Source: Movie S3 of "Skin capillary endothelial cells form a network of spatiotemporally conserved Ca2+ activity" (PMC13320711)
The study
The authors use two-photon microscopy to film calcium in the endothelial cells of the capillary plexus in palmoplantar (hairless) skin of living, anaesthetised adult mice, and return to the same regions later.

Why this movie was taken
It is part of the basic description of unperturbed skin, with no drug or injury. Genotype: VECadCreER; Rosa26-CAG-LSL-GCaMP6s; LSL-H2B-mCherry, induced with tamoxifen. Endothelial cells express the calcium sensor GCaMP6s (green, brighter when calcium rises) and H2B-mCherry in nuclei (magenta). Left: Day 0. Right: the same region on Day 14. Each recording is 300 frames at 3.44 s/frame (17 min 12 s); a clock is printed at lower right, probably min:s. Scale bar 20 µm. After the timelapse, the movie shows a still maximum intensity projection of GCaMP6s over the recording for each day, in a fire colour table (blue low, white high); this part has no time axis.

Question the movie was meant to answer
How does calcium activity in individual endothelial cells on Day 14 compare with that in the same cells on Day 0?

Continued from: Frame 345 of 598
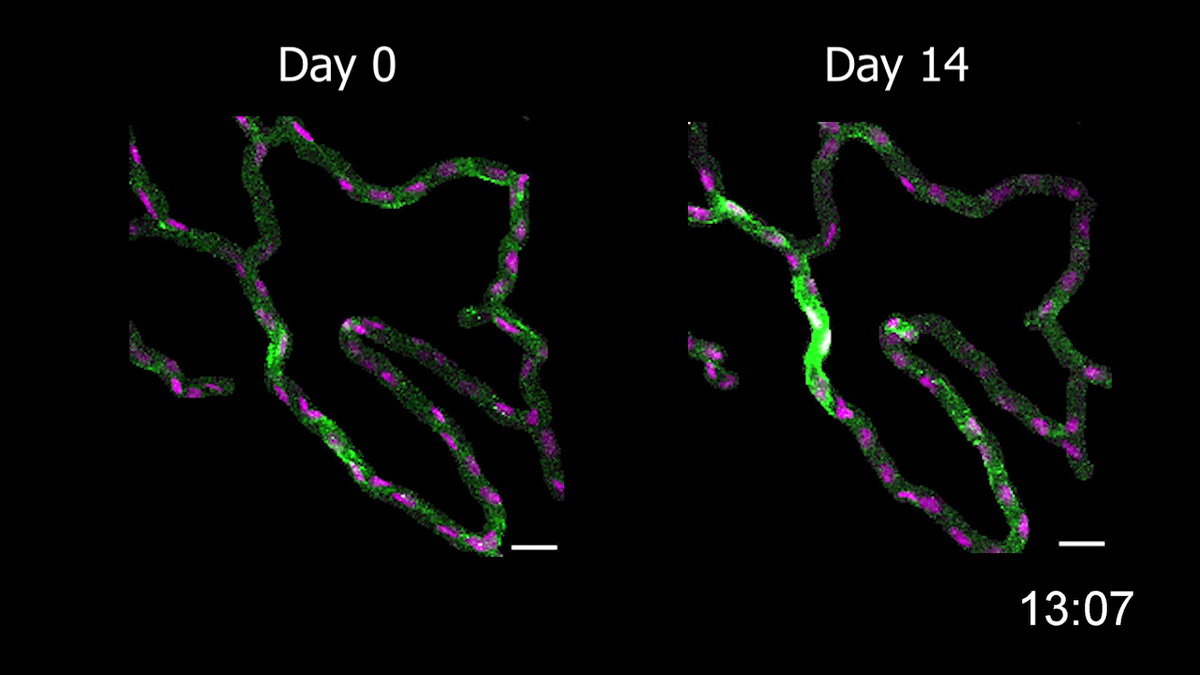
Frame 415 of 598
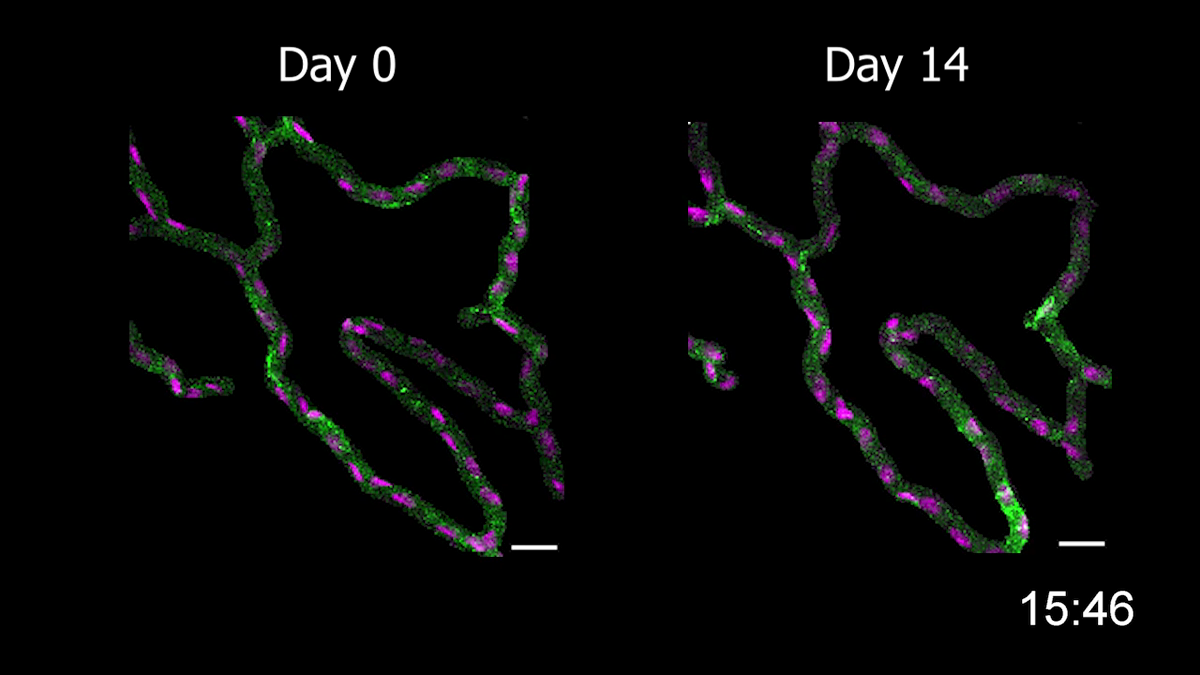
The endothelial cells of the upper outer limb on Day 14 hold their shared rise for over a minute, then clear it from the edges inward. The group stays bright through 13:59; by 14:26 the lower cells are dimming while the hotspot core remains high, and by 15:18 all are near baseline apart from a single-cell pulse at 15:04. The starting site is thus among the last to rest, probably because release or entry is strongest there. The branch across the junction stays bright and fades over the same minutes. The branch stretch next to the junction, almost silent before, is raised modestly from 13:00 to about 14:40 and falls with the hotspot, which makes a link more plausible. At 15:25 both sites pulse briefly together.

The Day 0 lower limb held a similar plateau early on, so both days show this sustained mode, but in different segments. That Day 0 group now gives only a pulse in its lowest cell at 13:38–13:49, rests around 14:26–14:54 and is modestly active again by 15:42, after cells higher up fire at 15:18.

Spur cells flare on Day 0 at 15:18 and on Day 14 at 15:42. The Day 14 bend brightens modestly at 15:46, about twenty seconds after a stronger inner-limb pulse at 15:28. Spread or a local trigger could explain it.

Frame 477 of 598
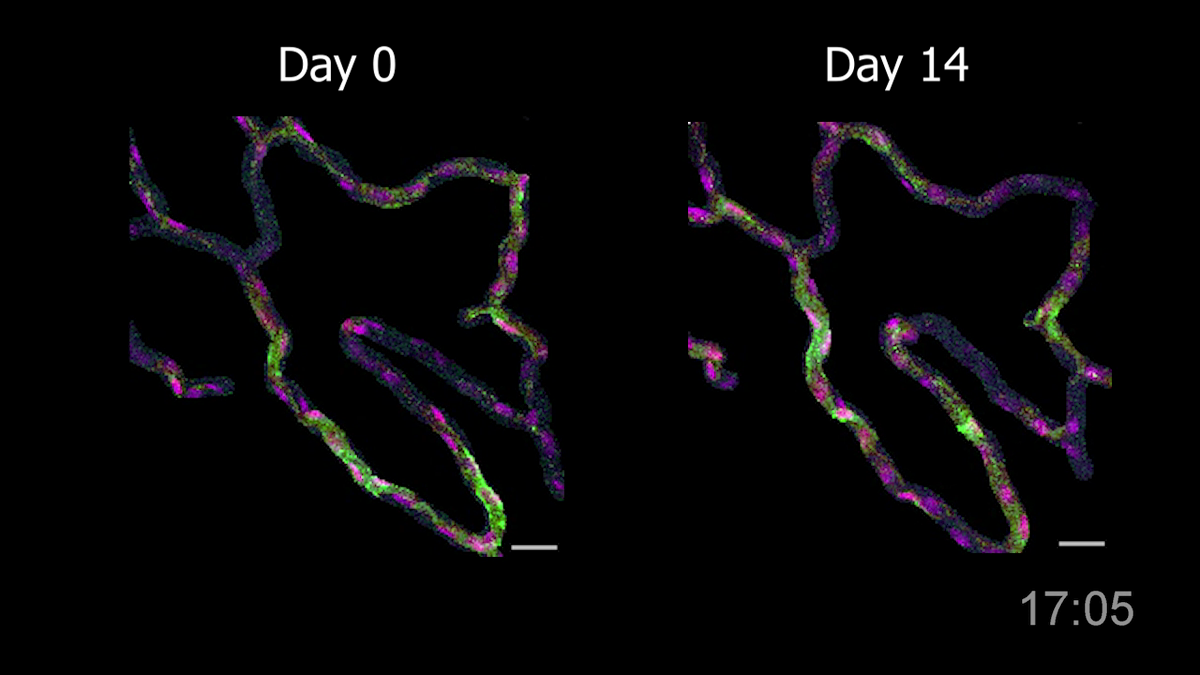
The endothelial cells of the inner limb on Day 0 now produce the clearest travelling signal of the recording. A cell just above the bend rises at 16:34, and the three cells above it follow in order within about ten seconds, a front moving roughly 40 µm at about 4 µm/s toward the hairpin tip. It stops sharply before the next, always quiet cell. The cells reached last recover first, and by 16:58 only the starting end is still high. This order and speed fit recruitment through gap junctions or released messenger such as ATP. In brain capillaries calcium events were reported to stay within single cells, whereas resistance arteries conduct them [PMC8861442]. The starting cell matches the one that brightened at the Day 14 bend at 15:46, which supports a conserved site. The Day 0 lower outer limb is moderately active again, peaking at 16:27–16:34.

On Day 14 the outer-limb hotspot, which last pulsed at 15:25, restarts: the cell at its lower edge brightens at 16:06, the hotspot follows at 16:13 and surges at 16:34, then fades to a modest level by 17:05. Here a neighbour leads, so the hotspot can probably be recruited as well as recruit. The branch across the junction flares at 16:13 and 16:58. The usually quiet base of the far hairpin limb pulses at 16:16–16:34.

The cells still respond strongly at the end, but they fire less: active time falls from about 26% in the first third to 15% in the last on Day 0, and from 27% to 21% on Day 14. After 17:05 the movie dissolves into the projection, so the colour shift is not calcium.

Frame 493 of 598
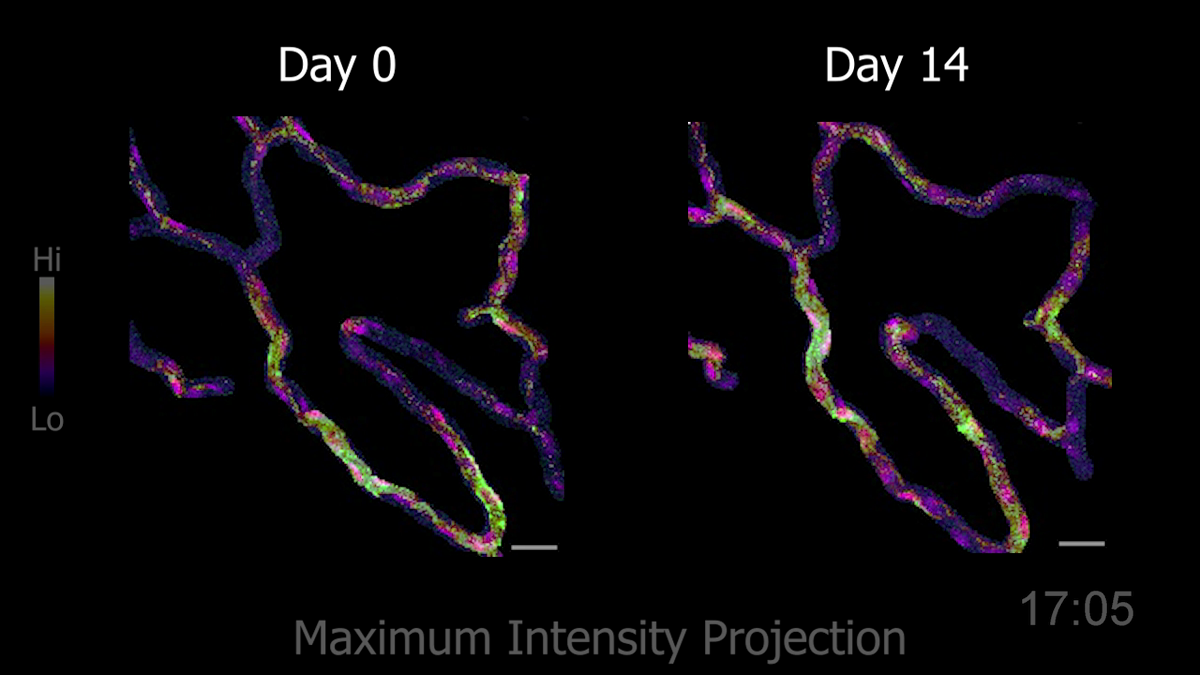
The endothelial cells give no new information on timing here: the clock stays at 17:05 while the last timepoint blends into the projection, so no calcium change occurs in this interval.

The projection keeps each position's highest GCaMP6s signal, so a cell that flared once can look like one that fired repeatedly. Its low areas are more telling. On both days much of the far hairpin limb stays near the bottom of the scale, so those cells probably never rose strongly, unless they express little reporter. The connecting vessel above the junction is low along its whole length on Day 0; on Day 14 its lower part is low, but the upper part gave small pulses during the recording. The spur and the lower inner limb toward the bend are active on both days. The strongest outer-limb activity still appears to differ, lower on Day 0 and nearer the junction on Day 14. More than half of this mixture is still the last timepoint, including nuclear H2B-mCherry, so finer comparison must wait for the finished projection.

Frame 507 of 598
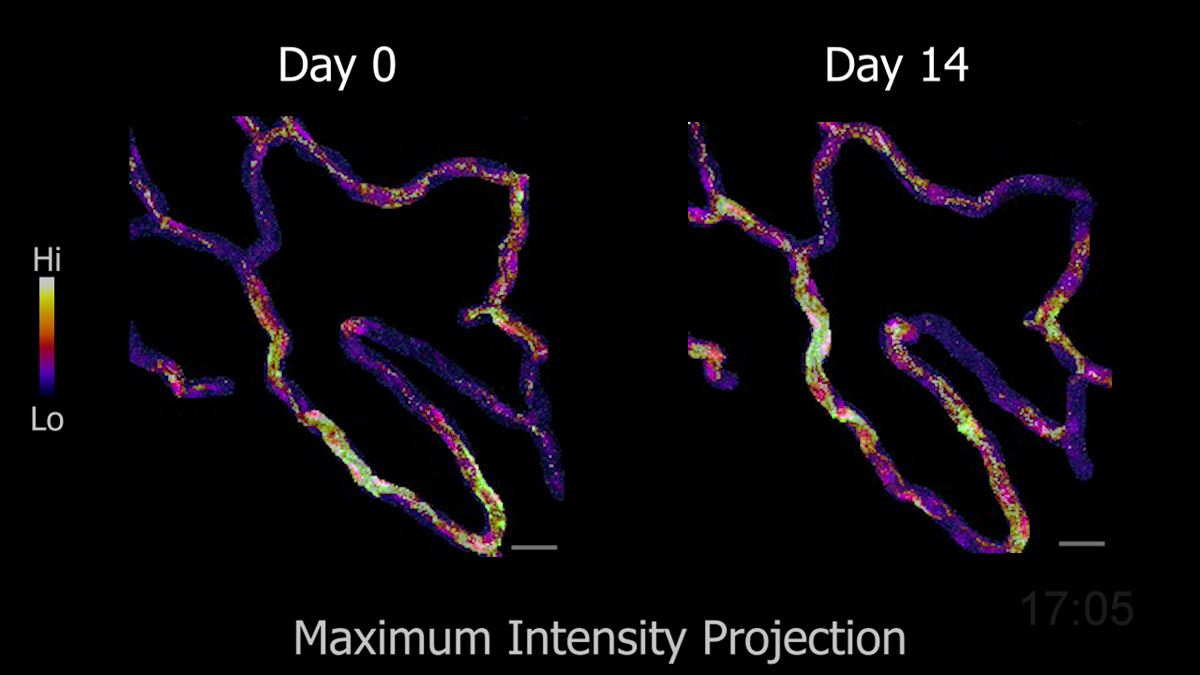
The endothelial cells add no new calcium events here: the clock remains at 17:05 and only the peak-signal summary becomes clearer, with nearly half of the last timepoint still mixed in.

This summary suggests that responsiveness is partly retained by place. Cells around the spur, at the upper outer-limb site and along the lower inner limb reached raised peaks on both days, while the lower part of the connecting vessel and most of the far hairpin limb stayed low on both.

Peak size is less well conserved. The lower outer limb dominates on Day 0 and the upper outer limb on Day 14. Cells in the branch across the junction peaked higher on Day 14, whereas those at the outer corner of the vessel carrying the spur did so on Day 0. Changed store release, entry or local stimulation could explain this, but so could cell rearrangement, reporter level or imaging depth. Peak height also cannot show how often a cell fired.

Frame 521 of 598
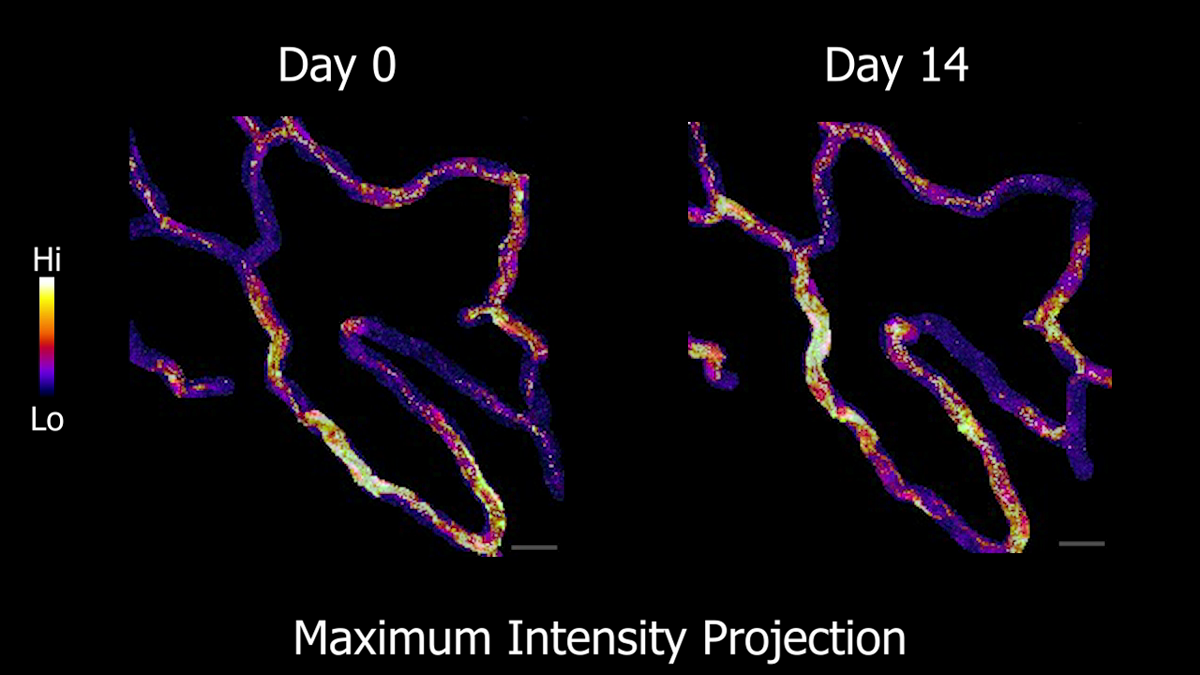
The endothelial cells show no new calcium events, because this is now mainly the still of peak GCaMP6s, with about a third of the last timepoint left. The division between responsive and quiet stretches holds as the blend weakens, so leftover signal or nuclear H2B-mCherry did not create it.

The clearer summary sharpens two comparisons. Inner-limb cells peaked high from the hairpin tip to the bend on Day 14, whereas on Day 0 the high peaks lie mainly toward the bend, so more of this limb probably responded at the later session. The Day 0 peaks there also depend heavily on the single wave near 16:40, whereas the Day 14 cells fired many times. In the branch across the junction on Day 0, a narrow high streak runs within an otherwise low vessel wall, which fits one cell firing beside quiet neighbours rather than the whole tube responding together, although isolated bright specks are probably noise.

Overall, responsive places are partly retained over two weeks, while peak strength shifts among them. This view hides the nuclei, but their matching order in the timelapse makes it likely that many of these places are the same cells.

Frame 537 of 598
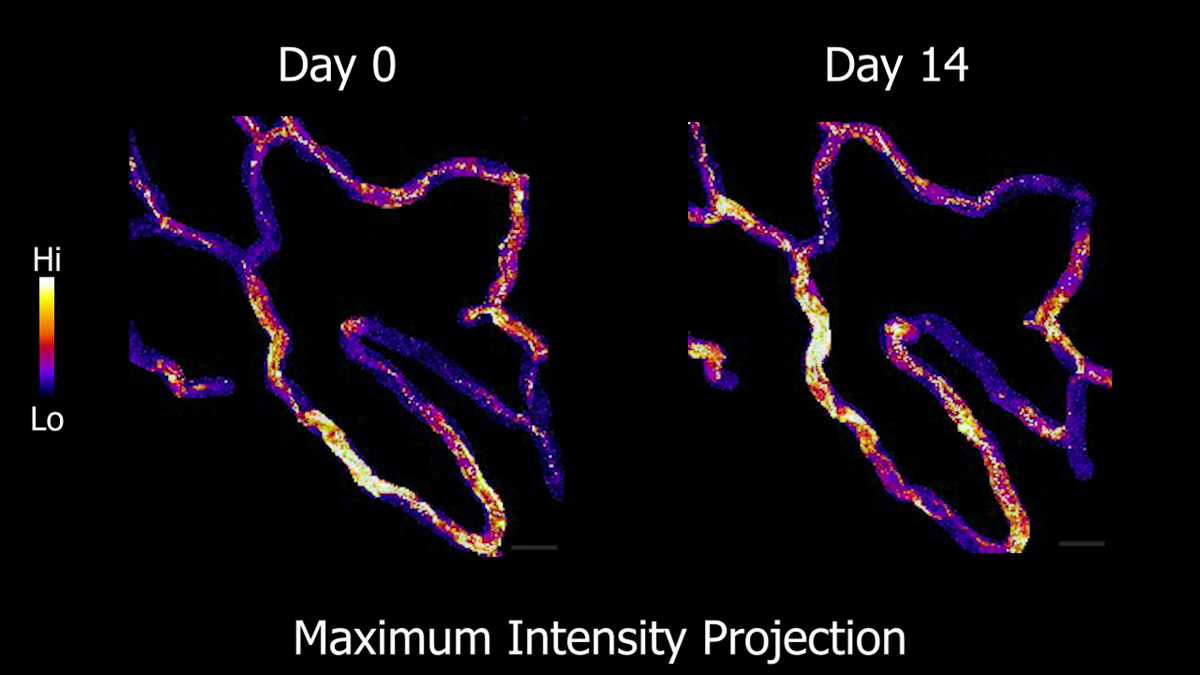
The endothelial cells show no new calcium events: the still of peak GCaMP6s is almost complete, and every segment keeps its rank as the last of the final timepoint and the scale bar fade.

One limit is now clearer. Cells of the lower outer limb on Day 0 and the upper outer limb on Day 14 reach the top of the scale, so the projection cannot rank peaks within those groups or say which group rose higher. It does show that each of these stretches still responded at the other session, with lower peaks. This fits a retained ability to signal whose strength varies, probably through store release, entry or local stimulation, although one 17-minute sample per day could miss rare large events.

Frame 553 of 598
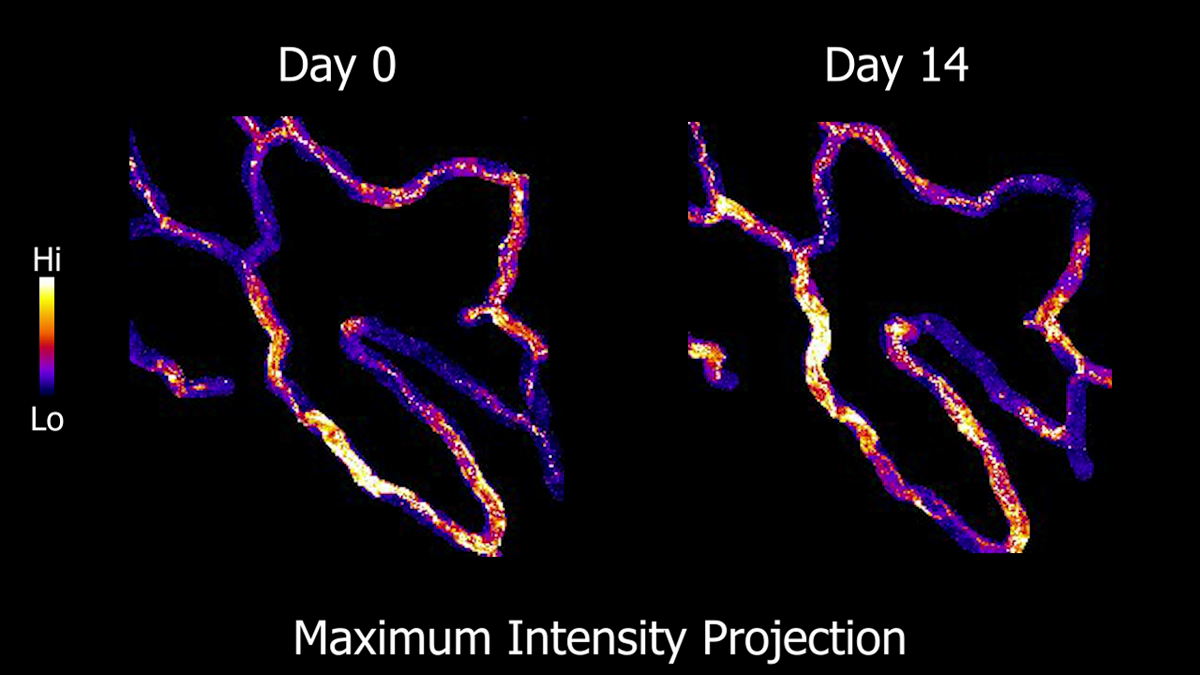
The endothelial cells show no new calcium events; the last of the final timepoint has just faded and this is the finished still of peak GCaMP6s.

The summary does bear on how far signals travel. On Day 0, the strongly responding cells of the lower outer limb end abruptly at a short, low-peaked stretch, beyond which peaks rise again in the cells further up. The inner-limb wave near 16:40 likewise left raised peaks up to a sharp border with the quiet cell above it. On Day 14, high peaks in the upper outer limb and the branch across the junction give way to mostly low peaks in the connecting vessel that meets them. So signals can cross several cells but even the largest did not carry strongly into every neighbour. Weak coupling at particular junctions, or neighbours with a lower capacity to release calcium, could set these borders. Low reporter level in those neighbours could produce the same borders, and a maximum projection cannot show whether weak signals crossed them.

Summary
Endothelial cells in this resting capillary plexus signal through asynchronous, local calcium rises, typically 12–13 s wide at half height on both days. Release, entry and clearance probably set each pulse; GCaMP6s shows the rises, not their source. On Day 0, cells of the lower outer limb rose by 00:41, just after the bend, held a plateau until about 02:48, were near baseline by 03:09 and refired from 04:11 onward. On Day 14, the strongest group lay higher on the same limb: a hotspot built from 12:29, recruited neighbours on both sides by 13:00, cleared by 15:18, pulsed at 15:25 and restarted by 16:13. The clearest spread was on Day 0: from 16:34 a wave crossed four inner-limb cells at about 4 µm/s and stopped at a quiet one. Spur cells fired repeatedly on both days. Cells stayed responsive, but active time fell through each recording, more on Day 0 (26% to 15%) than Day 14 (27% to 21%). The asynchrony argues against one flow change driving every cell; grouped rises fit short-range coupling or shared local stimuli. The closing projection adds no events.

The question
The movie answers largely. Nuclei along the outer limb, bend and inner limb keep their order and spacing, so 19 cells can probably be paired. Fifteen fire at least twice on both days and one is silent on both, so 16 of 19 keep their active or quiet status. Elsewhere, the spur stays active and most of the far hairpin limb stays low. Peak height is moderately conserved among the paired cells (rank correlation 0.58), but the fraction of time active is not (about 0). The dominant site moves from the lower to the upper outer limb, the cells at the bottom of the bend, active on Day 0, are almost silent on Day 14, and the upper connecting vessel gains small pulses. One region and 17 minutes per day cannot establish how general this is.

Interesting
1. Sustained group rises occur on both days but in different cells. Cells may enter this mode temporarily, perhaps through changed local stimulation or calcium entry. I am confident of the shift, unsure of its cause. Daily imaging with nucleus-matched traces, then entry or IP3-receptor blockade, would test it.

2. Signals sometimes relay between neighbours, as in the 16:34 wave, yet stop at particular borders. Brain capillary calcium events were reported to stay within single cells [PMC8861442], so this contrast deserves testing. In this study's companion recording, a Cx43-knockout network shows many cells held bright throughout, unlike its control, so Cx43 may help end calcium rises rather than only pass them on. Confidence is high for the wave's order, low for its route. Single-cell photostimulation with and without Cx43, plus a calcium-independent reporter, would separate coupling from responsiveness.

3. The repeatedly active spur looks shorter on Day 14, and nuclei bunch at the hairpin tip, which pulses on both days. Persistent calcium activity might mark remodelling sites. Confidence is low, since depth or angle could change both appearances. Longitudinal three-dimensional imaging with a perfused dye and nuclear tracking across many spurs and tips would test this.

